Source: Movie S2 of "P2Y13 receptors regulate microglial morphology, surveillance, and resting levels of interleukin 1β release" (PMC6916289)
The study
The authors compare microglia in acute hippocampal slices from wild-type mice and mice lacking the ADP receptor P2Y13, looking at cell shape, process movement, membrane currents and cytokine release.

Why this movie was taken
It shows the two stimuli used to test microglial process movement, both in wild-type slices. Left: a glass pipette filled with 1 mM ADP in external solution (white lines outline the pipette). Right: a small laser ablation simulating local injury (the white circle appears to mark the site). Red is isolectin B4-Alexa 594, which labels microglia and also blood vessels (large structures). Two-photon imaging about 50-100 µm deep at 34-36°C; stacks were taken every 30 s and are probably shown as maximum projections. The printed clock runs from 00:00 to 00:20, read as hours:minutes (20 min over 41 frames). Scale bar 30 µm. Whether the first frame is just before or just after each stimulus is not stated.

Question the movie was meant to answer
What do microglial processes do around each stimulus over time, and how do the two panels compare?

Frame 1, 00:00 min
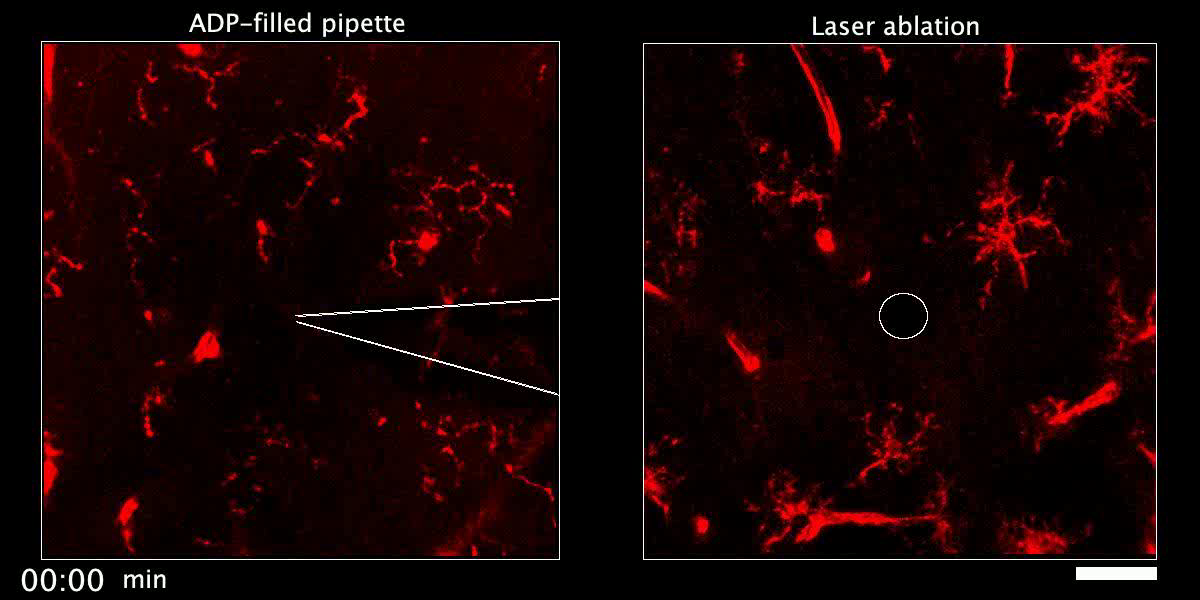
Microglia, the brain's resident immune cells, tile this hippocampal tissue, each holding a territory that it samples with fine, actin-driven processes while its cell body largely stays put. In the laser panel, the large branched cell beside the target extends arms in all directions, and its neighbours sit apart with little overlap. In the ADP panel the arbors look thinner and more broken up, probably because only parts of each cell lie within the imaged depth or label strongly. Isolectin B4 binds sugars on the surfaces of microglia and vessel endothelium, so the thick, smooth rods are capillaries, and some compact bright bodies could be either microglial somata or vessel segments.

The experiment probes directed process growth. ADP diffusing from the pipette should form a gradient. Ablated cells are known to spill ATP, which ectonucleotidases convert to ADP. In other work, microglial P2Y12 senses ADP, and blocking it stops processes growing toward a nucleotide source [PMC5783715]; P2Y13 binds the same ligand, but two wild-type slices cannot separate the two receptors.

The two populations show no shared bias toward either stimulus, and the tissue around the pipette tip and the circle is nearly free of labelled processes. One exception is the cell below the injury target, which already carries about two-thirds of its arbor on the target-facing side. That may be its resting shape or the start of a response, so this frame is only a provisional baseline.

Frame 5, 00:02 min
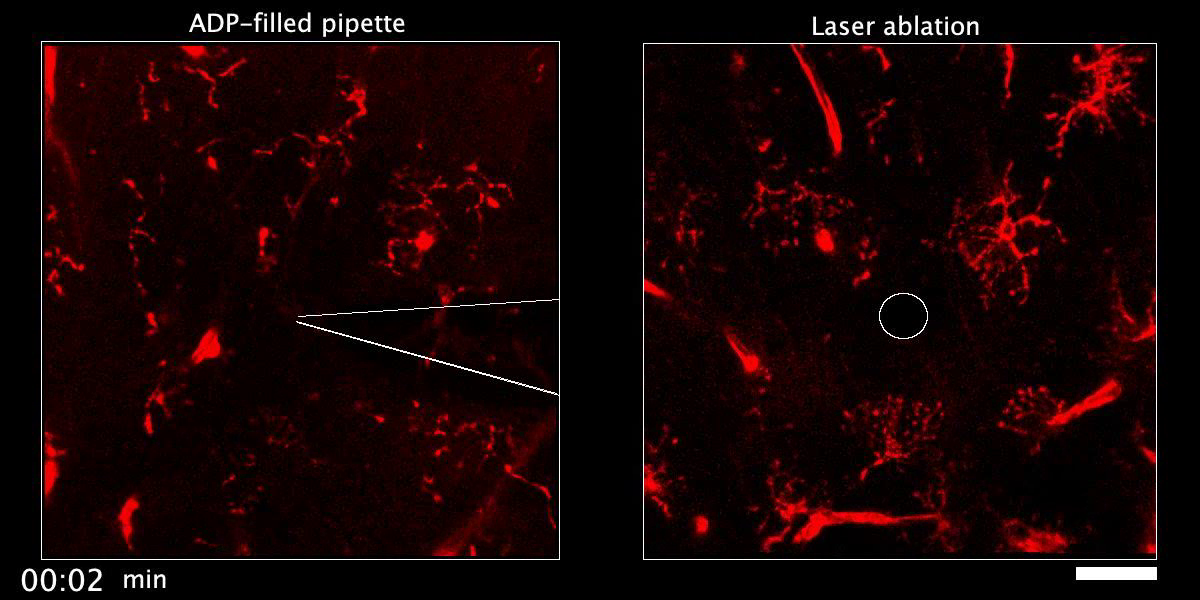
Within two minutes of the movie starting, microglia around the laser site polarise their arbors. The cell below the target replaces a few branched arms with a fan of fine processes ending in bulbs, its front advancing from about 38 to 31 µm from the target's centre. The large cell on the opposite side grows similar processes mainly from its lesion-facing flank, while its thicker rear branches persist. Another fan spreads from beside the nearby capillary, probably from a microglial cell lying against it. Somata stay in place, so the cells are redirecting processes rather than migrating.

Bulbous tips are typical of chemotactic microglial processes, and the convergent growth suggests a shared diffusible cue, probably ATP/ADP, that directs actin-based growth; in other slices, blocking actin polymerisation abolishes convergence on a laser lesion [PMC12993954]. Since this is under way within about 30 s, ablation may have preceded the first frame, which is then not a secure baseline.

Around the ADP pipette the response is fainter but has also begun. Below the tip, a dim arbor opens into a fan whose front moves from roughly 41 to 35 µm from the opening, and the small cell body near the opening sprouts fine processes on its tip-facing end. Neither target has been reached.

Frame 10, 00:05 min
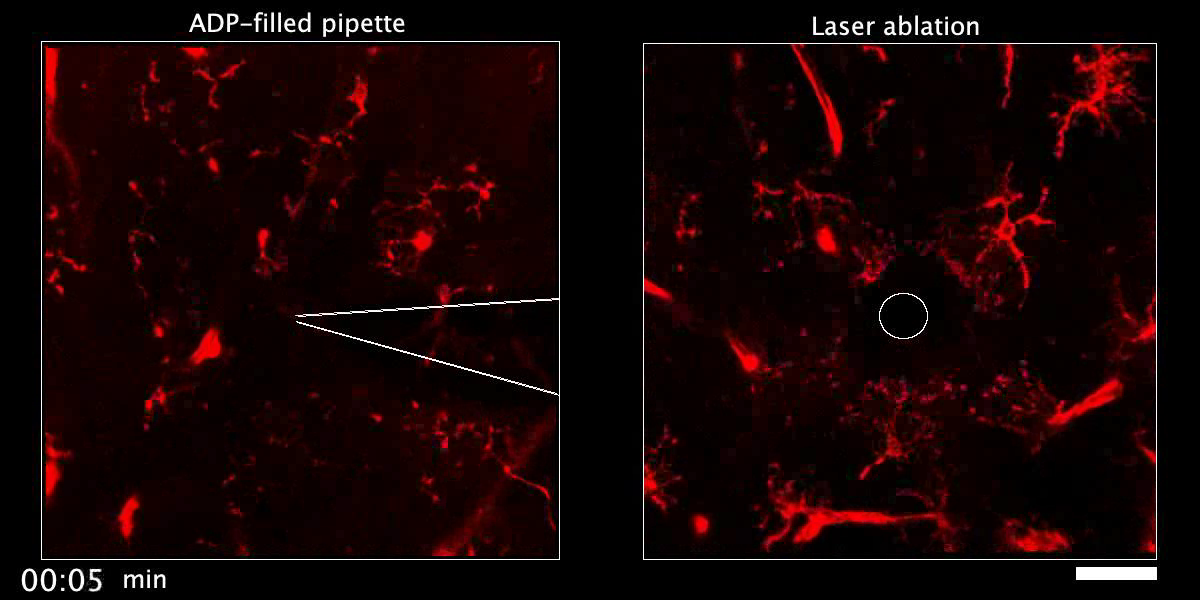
Microglia around the laser site are now closing a ring. At least four groups of processes, probably from as many cells, advance on the target from different sides, as expected if each reads the same gradient spreading from the injury. The front of the cell below moves roughly 5-8 µm toward the circle, about 2-3 µm/min, and its fan widens to meet the one beside the capillary. Tips from the upper-left cell gather into a dense cluster near the circle, and sparse tips now approach from beside the left-hand vessel.

In the large upper-right cell, the bulbs have moved outward, leaving faint, thin stalks behind, while its thick rear branches and soma stay put. The cell is probably shifting membrane and actin into the lesion-facing side.

Microglia around the ADP pipette polarise too, but less strongly. The small cell near the opening carries a clear tip-facing fan, the branched cell above the pipette gathers fine processes on its tip-facing side, and the dim fan below creeps a few micrometres closer. These fronts mostly lie more than 30 µm from the tip and have not joined. A shallower gradient or sparser labelling could explain the weaker response. The circle itself remains empty.

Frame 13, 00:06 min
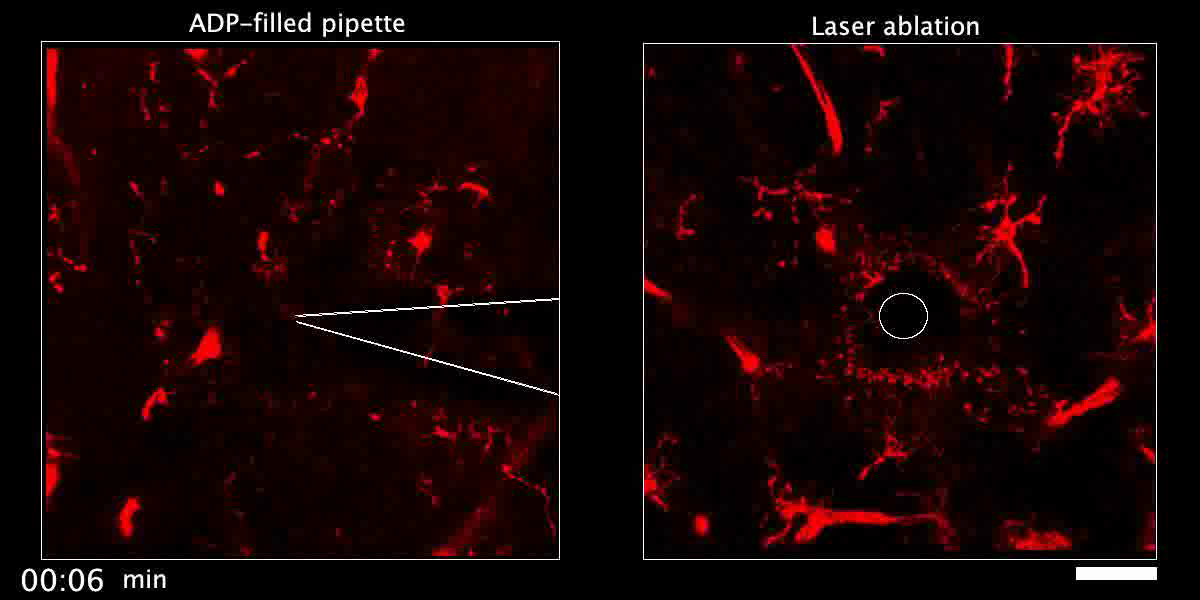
Processes from separate microglia now line up in a nearly continuous ring around the injury. The upper-left and upper-right cells' fronts join in an arc, while tips on the vessel side, sparse before, become a row meeting the front from the cell below. Only the right side stays thinly covered. The fronts lie roughly 18-24 µm from the target's centre, consistent with a radially spreading cue, probably ATP/ADP. The lower front gains about 3-5 µm, much the same pace as before, so the response has not slowed.

Bulbs crowd at the leading edge while the stalks behind fade, partly because compression blurs fine detail and squares off the ring. The somata hold position, so process extension still does the work, and the large cell's branch on the side away from the injury only begins to shorten. Neighbours' tips now share one border, so territorial spacing probably yields to the common cue.

Around the ADP pipette, fine processes keep their bias toward the tip, but heavy compression hides how far they advance. Their fronts lie about 30-40 µm from the opening on most sides, and only the small nearby cell's fan is closer. Neither target is reached.

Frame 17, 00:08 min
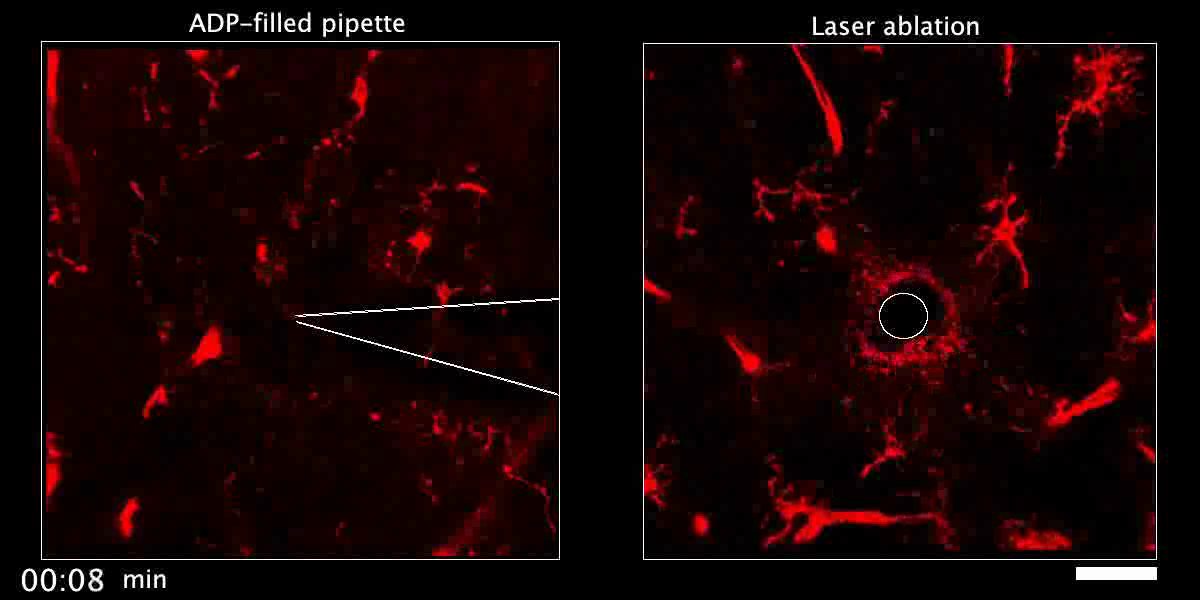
Microglia around the injury complete the ring and draw it tight. The thinly covered right side fills in, and the combined front moves from roughly 18-24 µm to about 11-16 µm from the target's centre. That is about 3-4 µm/min, at least as fast as before, though compression makes the exact edge uncertain. Sustained growth suggests the cue still guides tips close to its source, probably through continued nucleotide release.

As the circumference shrinks, tips from several cells crowd into a dense band, so the stronger lectin signal there probably reflects packed membrane rather than new cells. The zone the lower front just vacated is dim, with only faint stalks leading back. Somata hold position, but the large upper-right cell withdraws the thick branch on its far side, from about 20 to 14 µm from the soma. It is probably giving up territory behind while it extends toward the injury. The tips nearly touch the circle but have not entered it; such enclosure is thought to isolate damaged tissue.

Around the ADP pipette, the small compact body near the opening shifts about 4 µm toward the tip, and the faint front below creeps in to roughly 26-29 µm. The sides have not yet joined into a ring.

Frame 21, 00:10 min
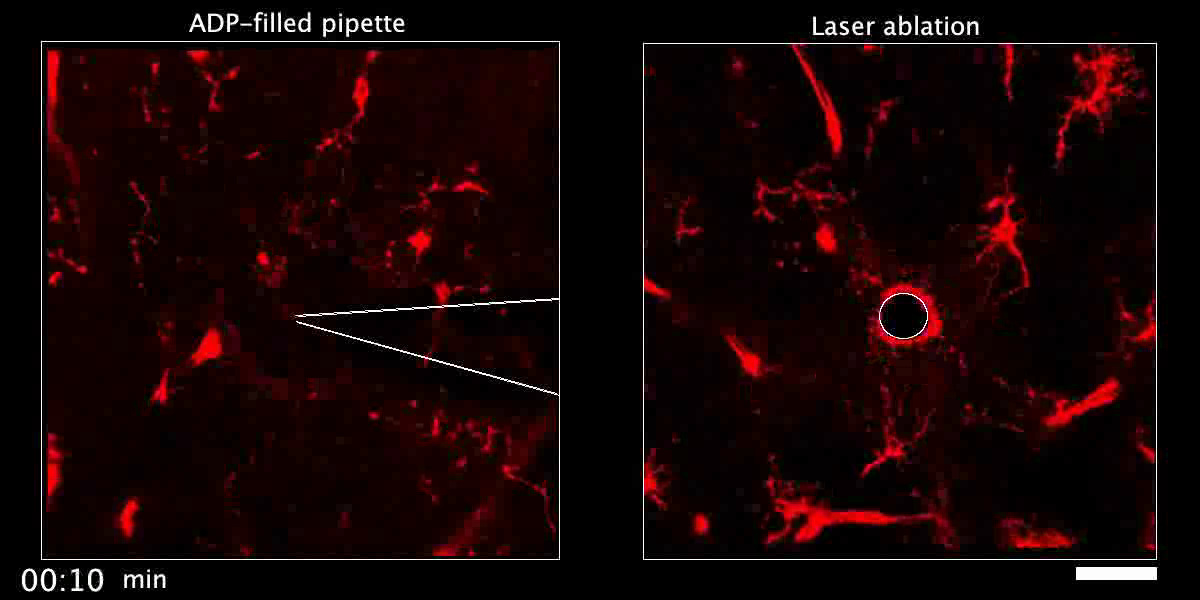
Microglial processes have now reached the injury, and their tips pack into a tight collar around the marked site. The front meets the circle, about 9 µm from its centre, within roughly the first minute. The trailing edge then catches up, drawing in from about 17-20 µm to 11-14 µm, so the collar narrows and its lectin signal intensifies. The leading tips have probably met damaged tissue or debris and stopped, while later tips pile up behind them. The collar's inner border follows the drawn circle all round, so the circle may hide what lies inside, and entry into the damaged core cannot be judged.

Behind it, the cell below keeps long, nearly straight stalks pointing at the lesion, and a thin process from the upper-right cell's flank curves the same way. These links suggest the tips are still attached to distant somata, which stay put. The upper-right cell's far-side branch shrinks to a stub.

In the ADP panel, faint processes merge into a low arc beside and below the pipette tip, about 26-28 µm away. The small body near the opening moves a further 3 µm toward the tip, and an elongated body below the large bright one shifts the same way by a few micrometres. These shifts continue the directed response, though no collar has formed.

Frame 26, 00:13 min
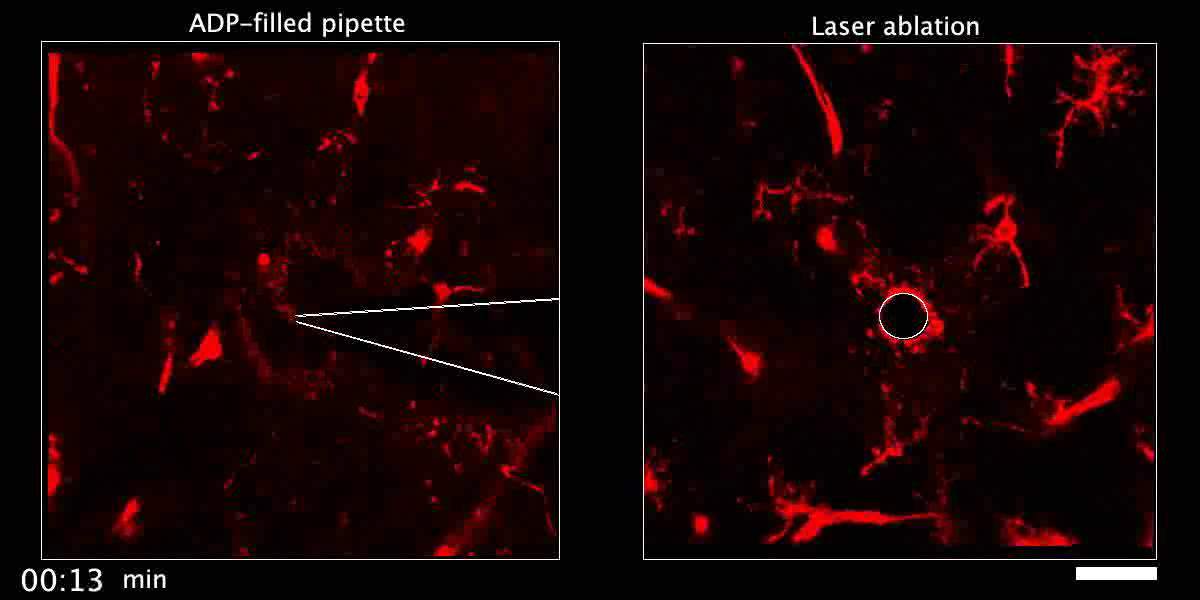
Microglia around the ADP pipette now form a clear converging front. A faint band of fine processes lies between the large bright body and the pipette tip, curves beneath the opening and is met by sparser processes above, making a broken ring. Its left and lower parts advance by about 4-6 µm to roughly 16-22 µm from the tip, about 2 µm/min, somewhat slower than the front around the injury. An ADP source is therefore accompanied by inward growth from several sides. The ring continues the faint fans seen earlier rather than starting late: tips crowd as they near the source, so the front becomes easier to see. The elongated body below the large bright one slides another 4 µm closer to the tip, so a thick process or a small cell body is moving with the response, while the large body stays put.

At the injury, inward progress has stopped. The collar stays put but becomes thinner and patchier, while the stalks from the cell below break into beaded segments, perhaps because membrane is redistributing or stalks are thinning, though compression exaggerates the gaps. A tip cluster persists on the upper-left side.

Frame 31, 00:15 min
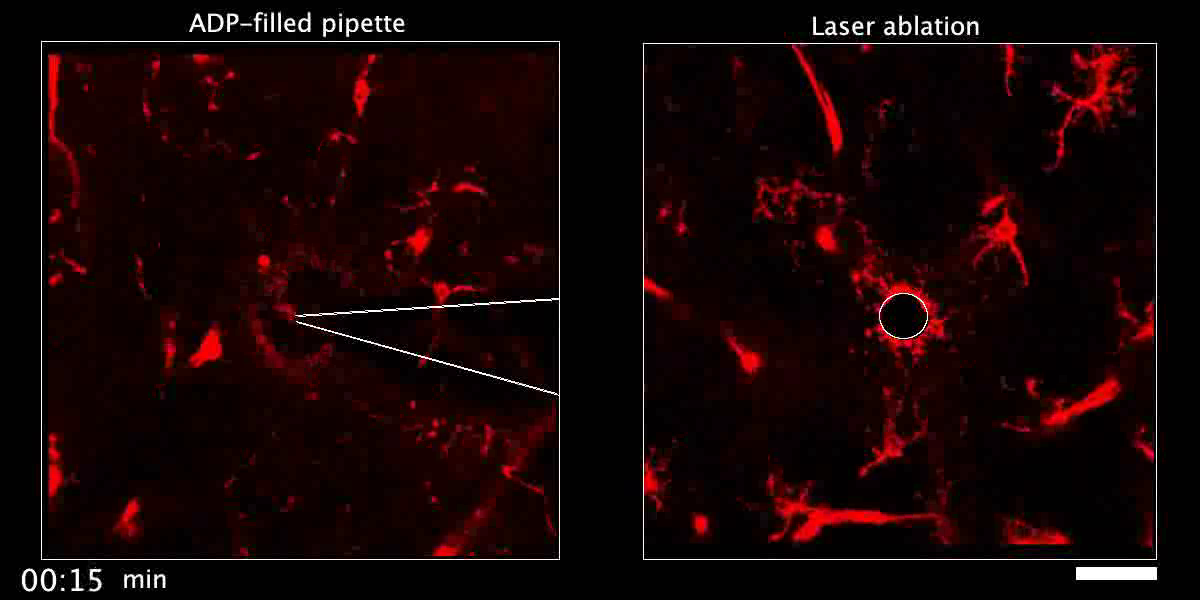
Microglia around the ADP pipette keep drawing their processes inward, and the broken ring becomes a more complete arc. Its left and lower parts move from roughly 17-22 µm to 14-17 µm from the tip, about 2 µm/min. Sparser processes above the tip tighten into a second arc, beginning beside the small round body. Dark tissue still separates most of both arcs from the opening, so the front is still travelling, steered probably by ADP spreading from the tip. The elongated body shortens as it slides about 8 µm to lie beside the large bright one, which itself stays still. The moving body could be a thick process being drawn in or a small cell body, which lectin labelling cannot distinguish.

At the injury, the collar holds its position, with short spikes radiating outward and stalks still leading to the cell below. Its signal rises modestly, so tips may still be arriving or rearranging after contact. Enclosure is being maintained here while it is still being built around ADP. The branched upper-left cell regains a lacy arbor, perhaps resuming local sampling.

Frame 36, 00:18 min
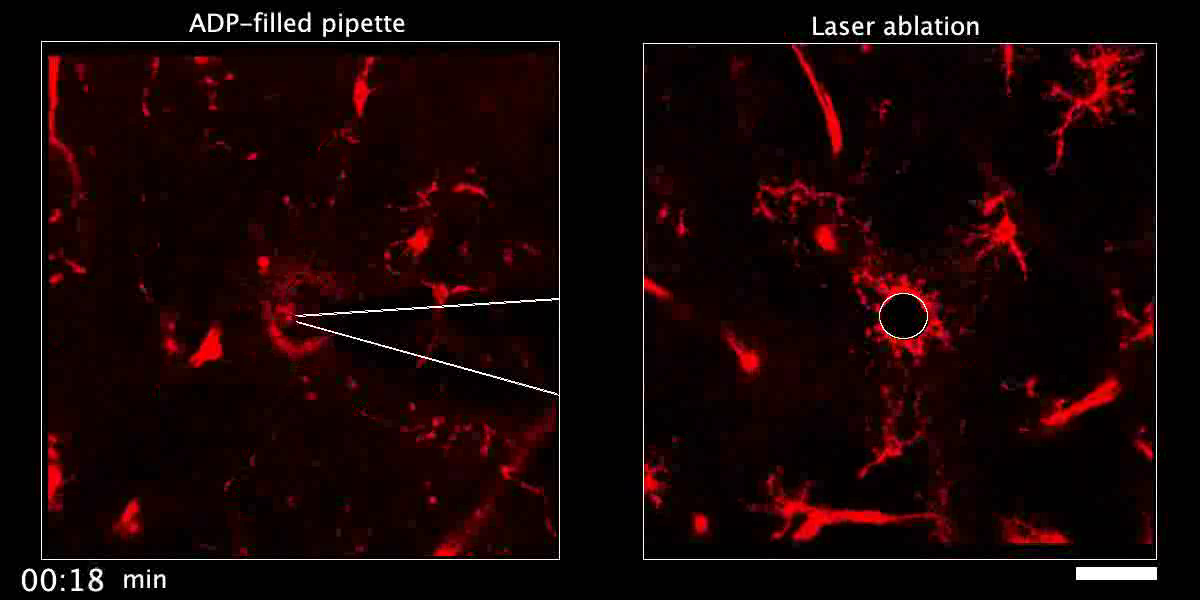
Microglia around the ADP pipette keep pulling their front inward, and it condenses as it shortens. The lower and left arc advances from about 14-17 µm to 10-12 µm from the tip, roughly 2 µm/min, so the response is not yet slowing. Its lectin signal sharpens and strengthens, probably because process tips crowd into a smaller circumference, as they did around the injury. A small cluster directly beside the opening also strengthens, so some processes have probably already arrived at the source. The upper arc advances less evenly and stays diffuse, perhaps because fewer cells supply it or because it lies at another depth. The elongated body that had been sliding inward nearly stops, and the other bright bodies hold position, so process growth carries this part of the advance.

At the injury, the collar stays closed around the circle up to about 17 min, with beaded tips radiating from it. The large upper-right cell carries more short, fine branches on its lesion-facing side while its rear arbor stays sparse, so it has probably not returned to even, local sampling. The injury picture stops updating at about 17 min, so it says nothing about the collar after that.

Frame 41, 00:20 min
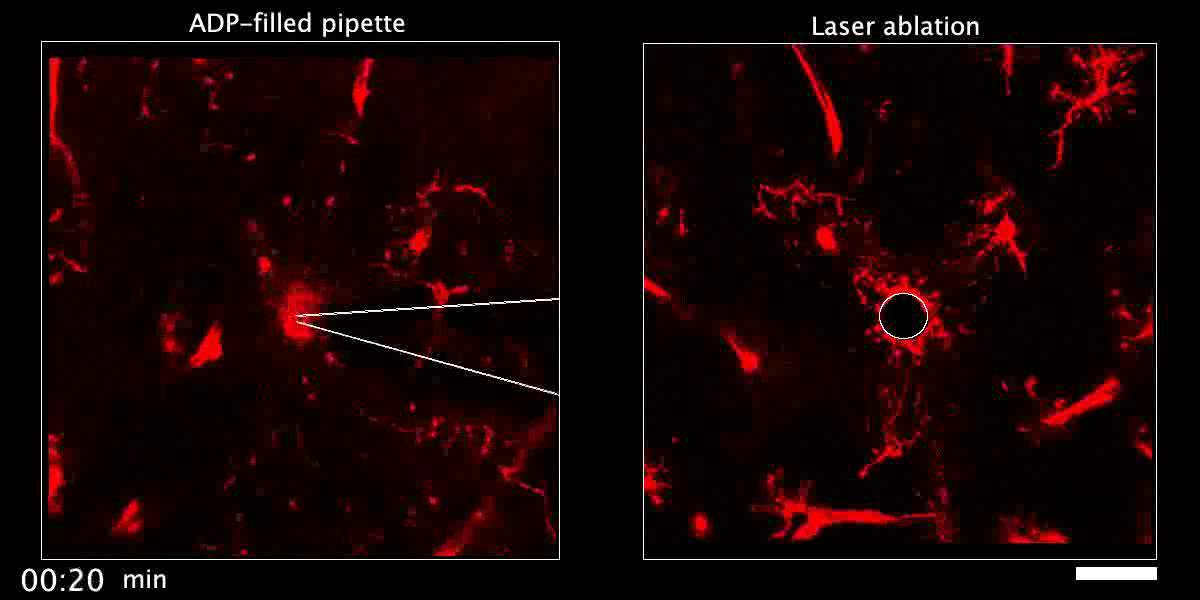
Microglia around the ADP pipette finish converging: their separate arcs collapse onto the opening and merge into one compact cluster. The upper arc, which had lagged, closes from about 16 to 11 µm of the tip within roughly 1.5 minutes and meets the lower front. The dark gap between them then fills and lectin signal builds at the source, probably from crowded process tips. Movement slows over the last half minute or so, as expected when tips run out of gradient to climb. Nearby bright bodies stay put in this interval.

The injury panel shows no new image here, only a held picture from about 17 min, so the persistence of its collar to 20 min is not tested. Processes gather at both sources, arriving about ten minutes later around ADP, although unknown stimulus timing limits that comparison. The end shapes look different: a filled cluster around ADP, a ring around the lesion. Damaged tissue might stop tips at its edge, but the drawn circle may hide the lesion's centre, so this difference is not secure. Arrival of processes at an ADP source supports, but does not prove, that ADP is part of the injury's own cue.

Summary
Microglia send out actin-driven processes, which nucleotide gradients can steer. In other work, blocking microglial P2Y12 stops processes growing toward a nucleotide source [PMC5783715], and blocking actin polymerisation abolishes convergence on a laser lesion [PMC12993954]. P2Y13 binds ADP too, and this movie cannot separate the receptors. Around the laser injury, several cells polarised within 2 min. By 5-6 min, fans of bulb-tipped processes had joined into a nearly continuous ring. The ring closed at about 2-4 µm/min and reached the marked site around 9-10 min, leaving a collar linked by thin stalks to at least one distant cell. As it closed, the large neighbouring cell withdrew a thick branch on its far side. The collar persisted, with more radiating spikes, to about 17 min, when the injury picture stops updating.

Around the ADP pipette, cells also turned toward the source within the first 2-5 min, but faintly. Their fronts moved in from about 40 µm at roughly 1-2 µm/min, became a visible broken ring by 13 min, and merged into a compact cluster by 20 min. The identifiable somata beside the injury stayed put. Around ADP the large bright bodies stayed still, while two smaller labelled bodies moved about 11-13 µm closer to the tip. Process growth therefore dominates, but some thicker cell parts or small cell bodies may move too.

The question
Processes converge on both stimuli. Around the injury they polarise by 2 min, encircle it by 5-6 min and enclose it by 10 min. Around ADP they also polarise early, but the front travels more slowly and looks fainter. It becomes obvious only at 13-15 min and reaches the opening by 18-20 min. So the later arrival reflects slower, fainter convergence more than a late start.

The movie answers clearly what processes do (5, 10, 15 and 20 min), but the comparison only partly: stimulus onset is unknown, labelling differs, each stimulus has one slice, and the injury has no new images after 17 min. It does not show which receptor acts, or that ADP is the injury's own cue.

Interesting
1. The large cell beside the injury sends processes toward the lesion and, between about 6 and 10 min, withdraws a thick branch on its far side from about 20 µm long to a stub. It may fund directed growth by giving up territory behind. Confidence is moderate, since focus and compression could exaggerate the loss. Test: track single cells with sparse membrane and actin reporters.

2. Cells near ADP turn early, yet their front moves at about 1-2 µm/min compared with about 3 µm/min around the injury. A shallower gradient may slow growth, or a burst from damaged cells may carry additional cues. Confidence is low to moderate, because early ADP fronts are faint and each stimulus has one slice. Test: uncage ADP at known times and doses, with an extracellular nucleotide sensor.

3. Two compact labelled bodies move about 11-13 µm toward the ADP pipette while larger ones nearby stay still. They may be thick processes being redistributed, or small somata that shift. Confidence is moderate for the movement and low for its identity. Test: label nuclei as well as membrane, and repeat with a pipette lacking ADP.

